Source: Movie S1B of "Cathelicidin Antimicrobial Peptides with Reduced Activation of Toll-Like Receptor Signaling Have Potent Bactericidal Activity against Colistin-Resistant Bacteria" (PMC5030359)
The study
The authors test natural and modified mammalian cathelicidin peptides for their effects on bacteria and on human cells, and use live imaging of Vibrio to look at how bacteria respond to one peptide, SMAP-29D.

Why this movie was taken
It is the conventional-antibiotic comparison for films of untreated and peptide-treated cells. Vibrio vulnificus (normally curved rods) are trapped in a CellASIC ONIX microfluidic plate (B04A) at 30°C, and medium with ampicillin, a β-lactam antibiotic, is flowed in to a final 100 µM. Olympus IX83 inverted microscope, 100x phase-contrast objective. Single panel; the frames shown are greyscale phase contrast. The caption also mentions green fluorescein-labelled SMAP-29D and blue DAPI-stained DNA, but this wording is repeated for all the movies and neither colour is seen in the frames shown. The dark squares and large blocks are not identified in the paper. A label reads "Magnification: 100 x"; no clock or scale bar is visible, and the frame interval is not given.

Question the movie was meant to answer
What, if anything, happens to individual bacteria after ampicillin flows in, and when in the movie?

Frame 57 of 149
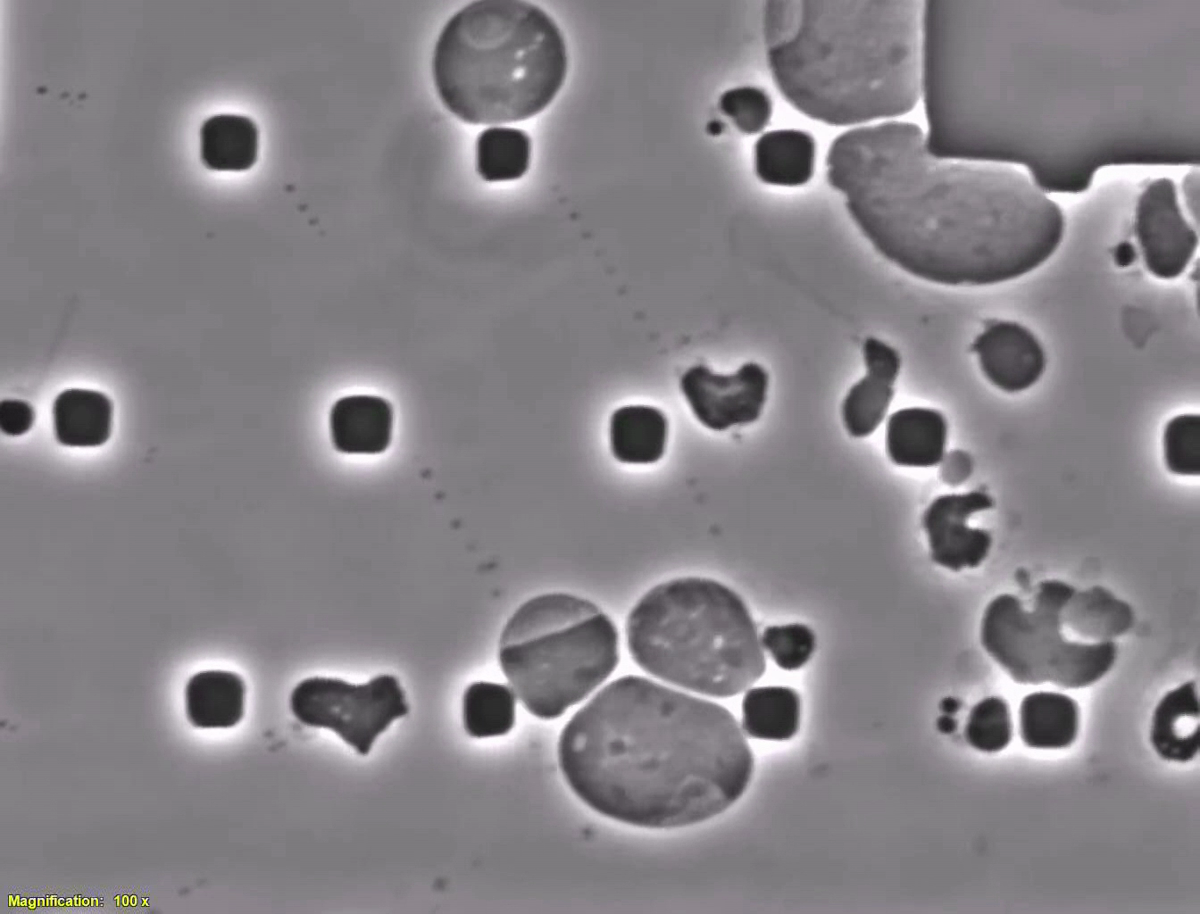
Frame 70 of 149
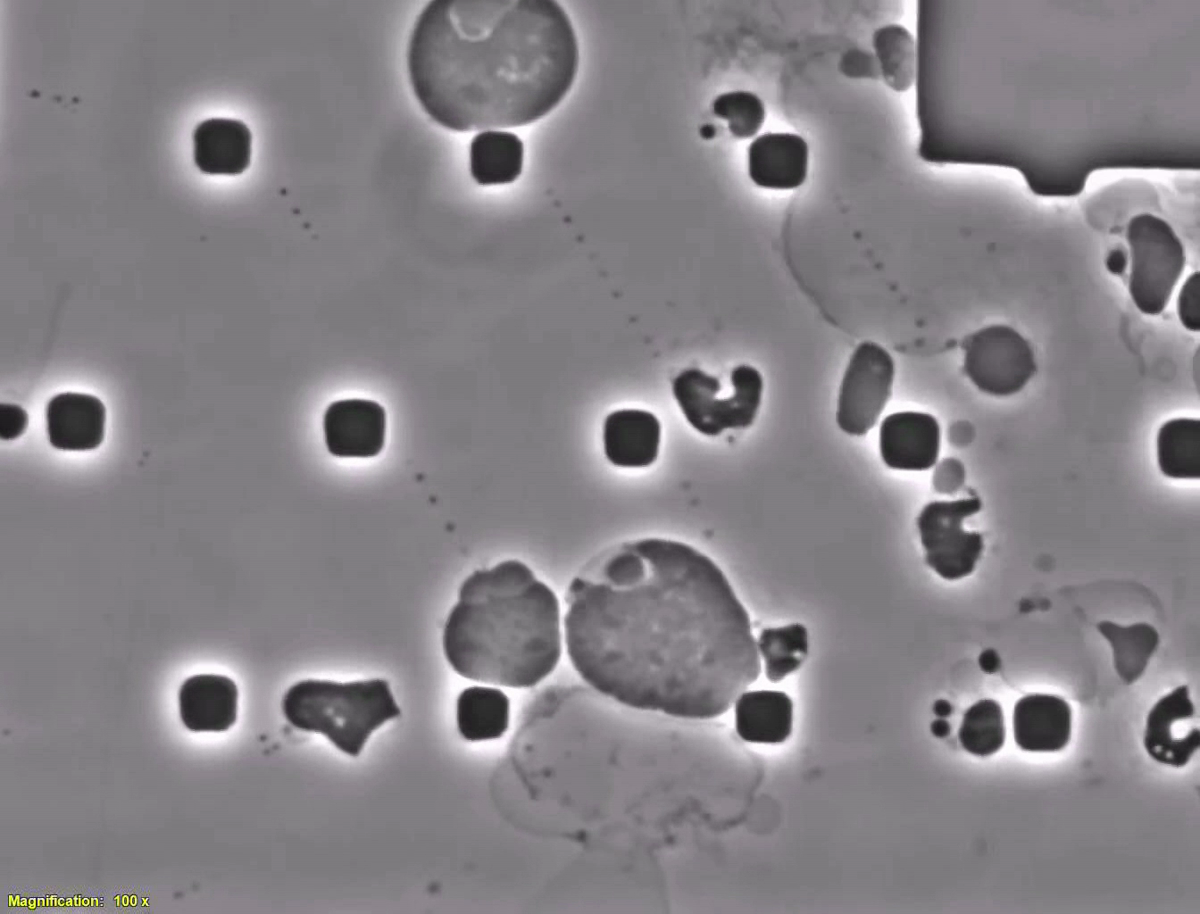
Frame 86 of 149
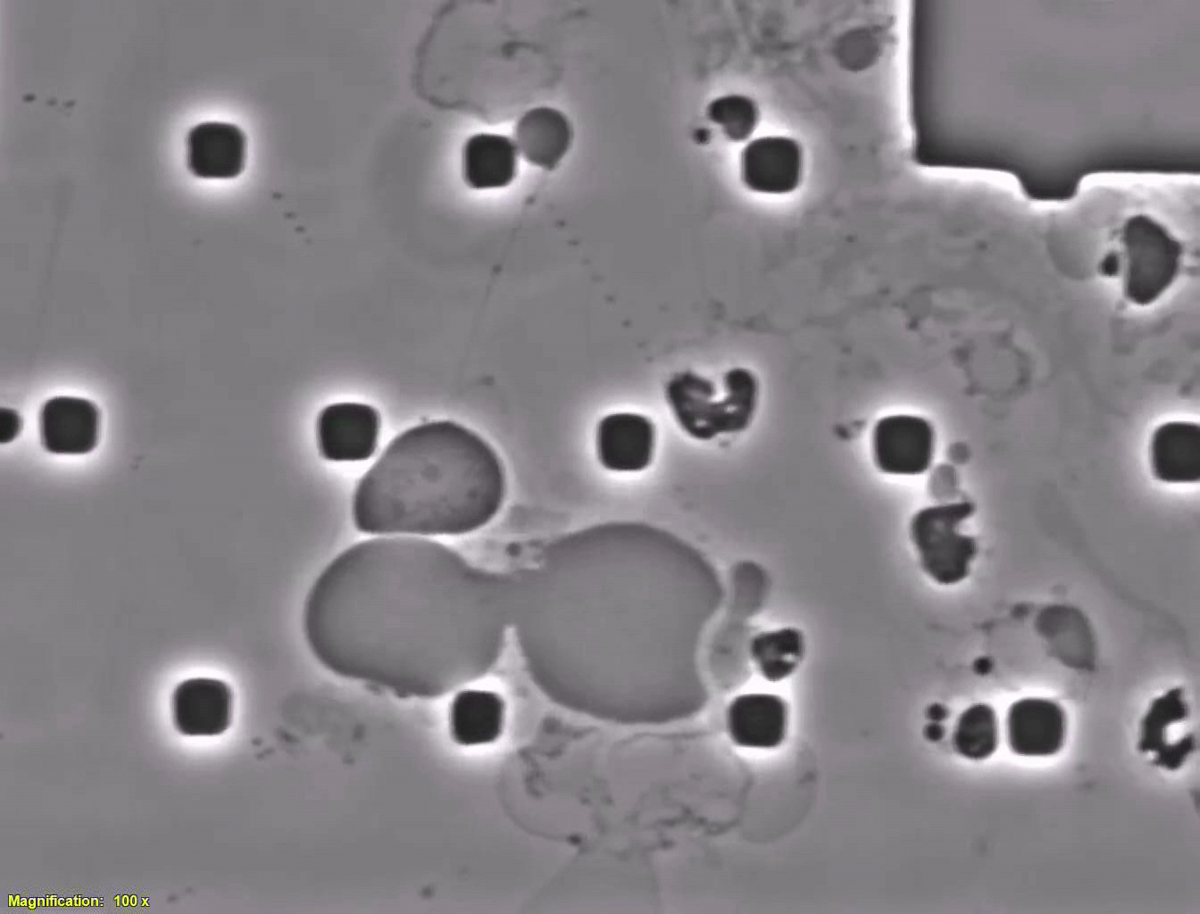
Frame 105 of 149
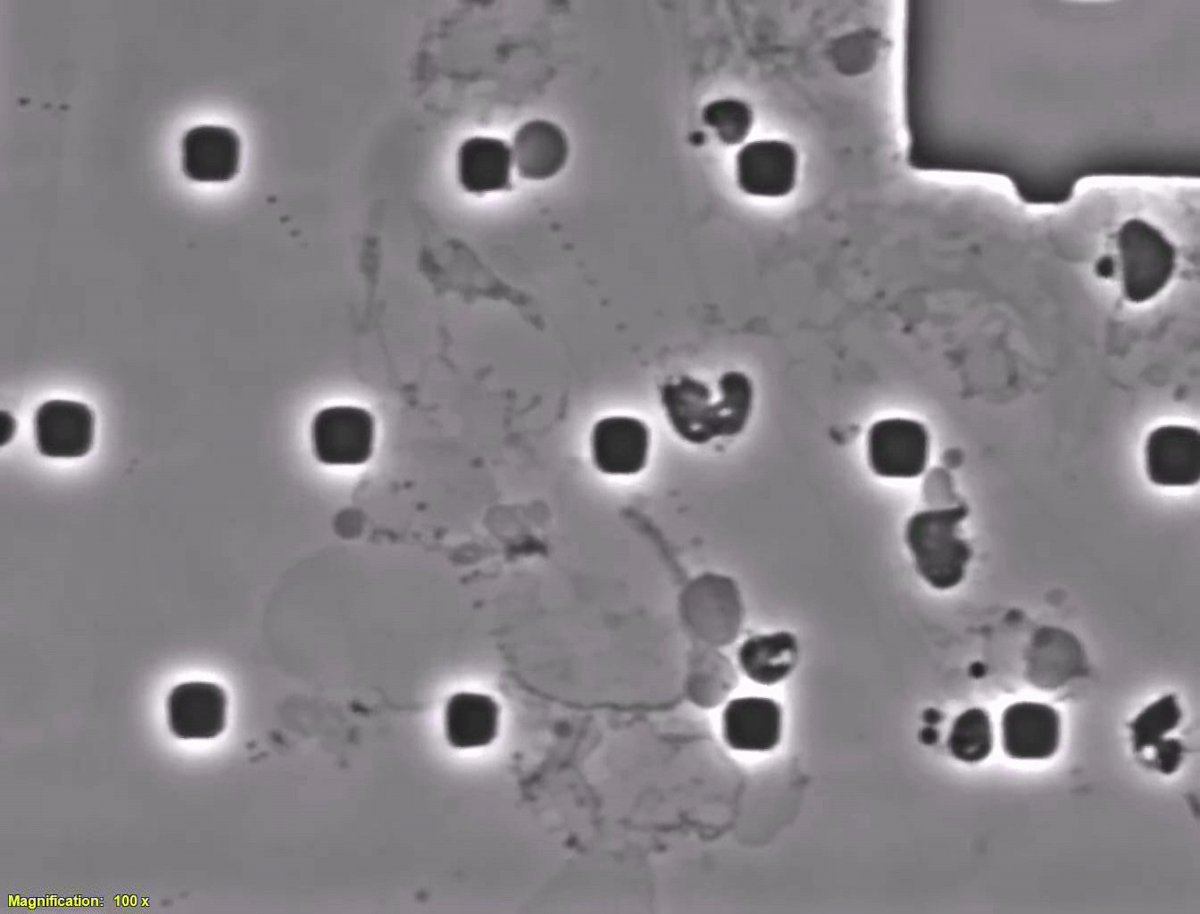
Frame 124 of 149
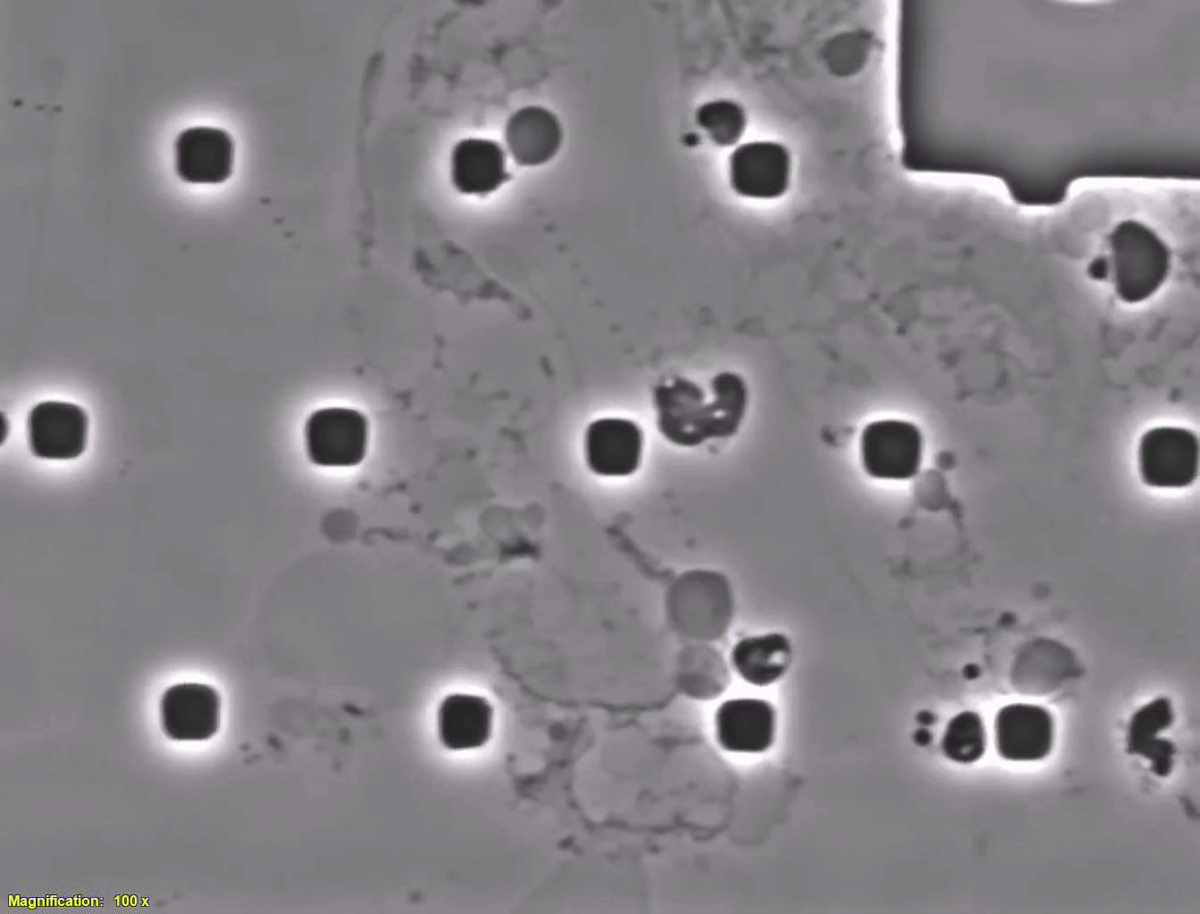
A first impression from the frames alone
Two-step death: a granular giant becomes a smooth, paler, two-lobed body, then empties several frames later. Seen: at frame 81 the giant is a speckled sphere with a ring-like inclusion. By frame 85 it is a larger, paler, uniform two-lobed body without spots or ring. It keeps this state through frame 89, then both lobes lose contrast together by frame 91. Inference: an area gain this fast is too quick for growth. The inner membrane may have ruptured first, so that cytoplasm mixed with periplasm inside a still-sealed outer membrane, which failed later. This differs from the notes' preferred reading of a protoplast squeezing out through torn outer membrane. If true, loss of the permeability barrier and visible lysis are separate events, and a cell can look unlysed when already dead.

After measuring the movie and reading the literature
One ballooned cell changes abruptly before emptying
One giant ampicillin-treated Vibrio cell (one clear case among six deaths examined) abruptly squeezed out a second lobe and turned smooth, stayed a bounded body for about seven frames, and only then emptied; the film cannot show which membrane broke first.

Which membrane failed first cannot be tested in this film: there is no label for cytoplasm, periplasm, outer membrane, membrane potential or viability. The two-step appearance is real, but it is clear in only 1 of 6 deaths examined, partial in 1 and absent in 4.

Ampicillin stops wall building, and Vibrio vulnificus here swells into giants. In the one the first reader picked, bright gaps and a scalloped edge appear at frame 82 and partly recede at 83. At 84 a second lobe stands to its left, joined by a neck where a ring-like inclusion had been, with debris beside it. Area rises by 44-53% in that step, nearly all in the new lobe. Texture falls to about 1.1 by 85 and stays there to 90; edge darkness falls by about a third and holds; the body is gone at 91. The neighbour kept its area and died later, so the lobe is not a fused cell.

The other deaths: two giants bleb and are ghosts one frame later; two contract with bright gaps for four frames first; one right-hand cell smooths and pales at 65, but its texture and darkness return before it empties at 70. Frame spacing is unknown, so brief stages may be missed. The other films have no ampicillin and show no giants.

I favour, at about 45%, a tear in the outer layers with the cell body squeezing out and swelling, its last membrane failing later. Against it: no left-behind envelope shows through the smooth body, dark spots vanish too, and the ghost's textured footprint is clear in only one of two bands measured. The first reader's view, inner membrane first, stays open (rival 35%; 25% in its full form, with the outer membrane alone holding the mixed contents). Loss of all structure and a dilution-like fall in edge darkness fit it, but dilution fits both, no inner debris is seen, and phase contrast with halos cannot weigh dry mass. 'Dead while looking unlysed' is untested.

The source paper says only that cells balloon and eventually burst; Fig. 4 has no ampicillin imaging. The nearest paper opened, PMC5511345, reports outer-membrane detachment and lysis in ampicillin-treated V. cholerae spheroplasts; separated compartments and protoplasts outliving a removed outer membrane are also in print. What remains new is the description of one smooth, two-lobed interval.

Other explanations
1. Inner membrane first, contents mixed inside a sealed outer membrane (first reader), about 35%. For: all internal structure vanishes, including dark spots and ring; sudden swelling; edge darkness falls to 0.60-0.66 of its value while area rises 1.44-1.53 times (inverse 0.65-0.69), as dilution would give. Against: any sealed swelling body would dilute the same way; no inner-membrane debris is seen inside the smooth body; the partial second case darkens again as it shrinks (core deficit 25.1 to 34.6, frames 65-68), though a pillar halo affects that value. Edge darkness is not a linear measure of dry mass. Decisive test not possible here.
2. Transient membrane hole that reseals with partial loss, or mixed failure of both membranes, about 15%. Partial loss cannot be excluded because integrated contrast is dominated by halo.
3. Fusion with the neighbour, about 3%: neighbour's area conserved and it dies separately.
4. Focus, drift, flow displacement or file artefact, about 2%: pillars stay sharp and the change is local. Flow may still have triggered the rupture.
Separate claim, 'dead while it looks unlysed': untested, 0 of 6 cells carry any viability or permeability marker.

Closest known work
Nearest opened: PMC5511345 (passages): ampicillin-made V. cholerae spheroplasts; longer exposure at high dose 'occasionally led to outer membrane detachment and cells lysis'. Same: ampicillin, Vibrio spheroplasts, outer-membrane loss together with lysis. Differs: species; no smooth two-lobed stage in the passages read.
PMC4401780 (passages): V. cholerae spheres with periplasm condensed into one compartment, cytoplasm pushed aside and a weakened outer membrane. Same compartments; no terminal stage in the passages read.
PMC7264237 (passages): giant Lelliottia protoplast outlives removal of its outer membrane, then collapses. Differs: needle removal, other species.
PMC8372035 (passages): E. coli bulging, swelling, then lysis under beta-lactam; staged, but the bulge grows steadily.
PMC8853513 (passages): spheroplasts held by the outer membrane; passages read do not test order of failure.
PMC5295617 (abstract only): phage spanins needed to disrupt the outer membrane.
Left as new: only the description of one smooth, two-lobed, several-frame interval between an abrupt change and emptying.

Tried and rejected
- Fixed-threshold segmentation broke the giant into rim pieces; its areas were discarded.
- Integrated phase deficit swings from 122,000 to 292,000 with halo and debris; cannot show mass conservation.
- Halo-ridge outlines pick up debris at 85, 89 and 90; only the 83-84 step and neighbour area are used.
- Fusion with the neighbour: rejected by area.
- Other five deaths: lower giant blebs at 64, ghost 65; crescent giant blebs at 69, ghost 70; top giant contracts with bright holes 75-78, ghost 79; neighbour likewise 93-96, ghost 97: 4 without a smooth stage. Right-hand cell partial: core SD about 5-6 falls to 3.13 and core deficit 37.1 to 25.1 at 65; both rise again at 66-69, ghost at 70. Its SD returns to about 5.5, against a lasting smooth stage, though a pillar halo affects this.
- Time scale: no reliable frame interval, so a smooth stage shorter than one frame could be missed in the other deaths.

